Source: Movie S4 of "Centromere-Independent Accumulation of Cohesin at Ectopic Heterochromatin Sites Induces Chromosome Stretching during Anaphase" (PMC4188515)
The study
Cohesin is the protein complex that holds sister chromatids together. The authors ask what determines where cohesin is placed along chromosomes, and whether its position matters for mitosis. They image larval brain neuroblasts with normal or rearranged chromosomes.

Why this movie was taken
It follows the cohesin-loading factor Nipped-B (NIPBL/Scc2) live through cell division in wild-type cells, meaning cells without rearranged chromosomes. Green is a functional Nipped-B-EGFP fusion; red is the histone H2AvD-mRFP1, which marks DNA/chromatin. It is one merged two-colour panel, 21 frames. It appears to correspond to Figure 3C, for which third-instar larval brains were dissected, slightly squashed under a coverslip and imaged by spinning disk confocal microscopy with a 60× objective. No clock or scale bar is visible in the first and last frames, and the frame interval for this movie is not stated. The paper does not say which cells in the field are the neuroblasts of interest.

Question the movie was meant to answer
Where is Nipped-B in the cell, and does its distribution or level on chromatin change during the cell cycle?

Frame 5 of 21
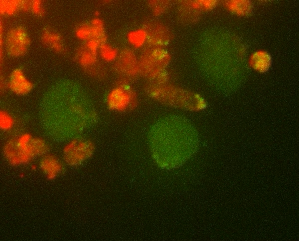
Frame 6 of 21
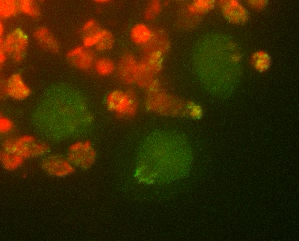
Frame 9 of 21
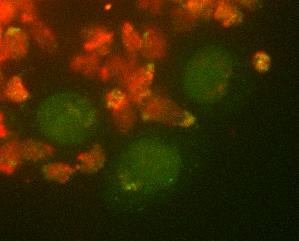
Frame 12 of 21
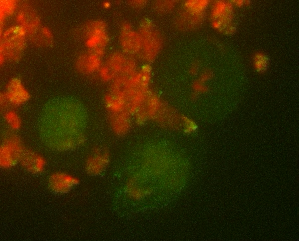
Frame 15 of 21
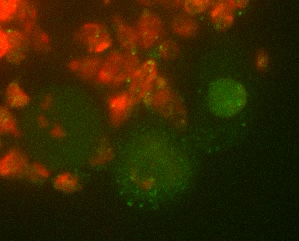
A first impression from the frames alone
Nipped-B returns in two steps: even nuclear refilling, then a one-sided cluster of dots or threads. Seen: each new nucleus is first small and nearly evenly filled (frames 4, 15, 19). Bright Nipped-B then sharpens at one edge (first cell 5-9, second 15-21, third 20-21), with weak H2AvD overlap. Known: centromeres lead in anaphase and can stay clustered afterwards. Inference: after import, the loader may first re-engage pericentromeric or another binding-rich chromatin, so cohesin reloading could be spatially biased at the start of the cycle. Focal drift is a weaker explanation because the sequence repeats three times.

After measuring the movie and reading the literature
Cohesin loader refills nucleus, then clusters at centromeres
In three of three dividing fly neural stem cells, the cohesin-loading protein refills the whole new nucleus and then brightens on the side that faced the spindle pole, a centromere-near cluster that the source paper already shows and explains.

When a fly neuroblast divides, cohesin is cut at anaphase and must be reloaded in the next cycle. This movie follows the loader, Nipped-B, through three divisions.

The main weakness comes first. The claim of two separate steps, even refilling and then clustering, is not established. When I shrank the next frame's nucleus to telophase size, with extra blur and noise, its cluster was no more conspicuous than what is seen in the first frame in two of three cells. The first nuclei are also already 5-16% brighter on the pole side in three of three. What does stand, in three of three, is growth: the cluster two frames later would have been visible even in a small nucleus.

The rest of the observation holds. In each cell Nipped-B is dispersed in mitosis, then concentrated in a small bright nucleus, and then brightest at one edge. The first bright spots lie 9, 12 and 22 degrees from the measured plate-to-pole direction; later they turn by up to 50 degrees in two cells. Overlap with histone is not weak: spots carry 1.2-1.7 times the nuclear median H2AvD, though some spill-over between channels cannot be excluded in cells 2 and 3. The stated frame range is too long, because the first cell loses its enrichment around frame 10 and many later dots are cytoplasmic.

The best explanation is accumulation on pericentromeric heterochromatin, which faces the old pole because centromeres lead in anaphase. The movie alone has no centromere marker, but the source paper does. Figure 3C shows this very cell with arrows on the cluster. Figure S4B shows Nipped-B next to the centromere protein CID. Figure 3D shows extra Nipped-B foci where heterochromatin is displaced, and Figure S5 shows the heterochromatin protein HP1 making a similar one-sided bar after mitosis. The text draws the same conclusion: preferential loading at these sites. Rad21 forms related clusters in the three other movies opened. Whether the clustered loader is bound or active, and whether it biases reloading in time, is untested here. In budding yeast, Scc2 is also nuclear before it returns to centromeres, by a kinetochore route.

What is left beyond the paper is small: pole angles in three cells, a caution that the apparent delay is partly a resolution limit, and fading of the cluster in one followed cell, where the ratio partly recovers later. The finding is real but is the paper's own result, so I score it low.

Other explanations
1. The cluster is there from the start and is only unresolved in the small nucleus (about 45% for the first-frame delay). For: shrink test in 2 of 3 cells and the first-frame pole-side tilt in 3 of 3. Against: in 3 of 3 the cluster two frames later would have been visible even when shrunk, so it does strengthen.
2. Focal drift (under 7%). For: no z information. Against: same order and side in 3 of 3 staggered cells, and Fig S4B.
3. Bleed-through (under 5% as the cause of the green cluster). For: LoG ratios in cells 2 and 3 overlap those of green puncta, so some red at spots may be spill-over. Against: red-dense patches before mitosis (red 1.17-1.88) have green of 0.80-1.10 in 19 of 21 cell-frames, the exceptions being 1.17 and 1.27, so red does not create the green.
4. Cytoplasmic puncta (stress, vesicles or photodamage; cause untested). Likely for many dots after about f13 and may inflate cell 2's late values. Does not explain cell 1 f5-9.
5. Nucleolar accumulation (about 5%). No nucleolar marker; CID and HP1 stills favour heterochromatin.

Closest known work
PMC4188515 (opened, source): same cell, same cluster, same interpretation. Left over: only the measured pole angles, the resolution limit on the delay, and one cell's fading.
PMC3627958 (opened): budding yeast Scc2-GFP is nuclear at all stages but off kinetochores in anaphase and early G1, returning from late G1. Similar nuclear-then-focal order; differs in organism and in a kinetochore-based route.
PMC5621834 (opened, passages): human Scc2 is nuclear in interphase and off chromosomes in mitosis; no polarised cluster in those passages.
PMC11716112 (opened, passages): human cohesin enters through nuclear pores and binds within minutes; loader kinetics not its subject there.
PMC3415455 (opened, passages): Nipped-B on polytene chromosomes; no post-mitotic series.
PMC11092853 (listing only, not opened): human centromere clusters and centrosome axis.

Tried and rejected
Sector-maximum polarity was noisy and gave conflicting directions in cell 1 (f7 105 degrees, f9 and f10 15 degrees), because a fixed circle missed the protruding spots; segmented spot angles were used.
First automated pole detection picked up neighbours in cells 2 and 3; redone with tight boxes.
Rad21 onset in S1 could not be timed because neighbours dominated the maximum before f33.
The original Nipped-B-EGFP paper was not retrieved.
Green never saturated and its mean fell only from 41 to about 36, so clipping does not make the cluster.

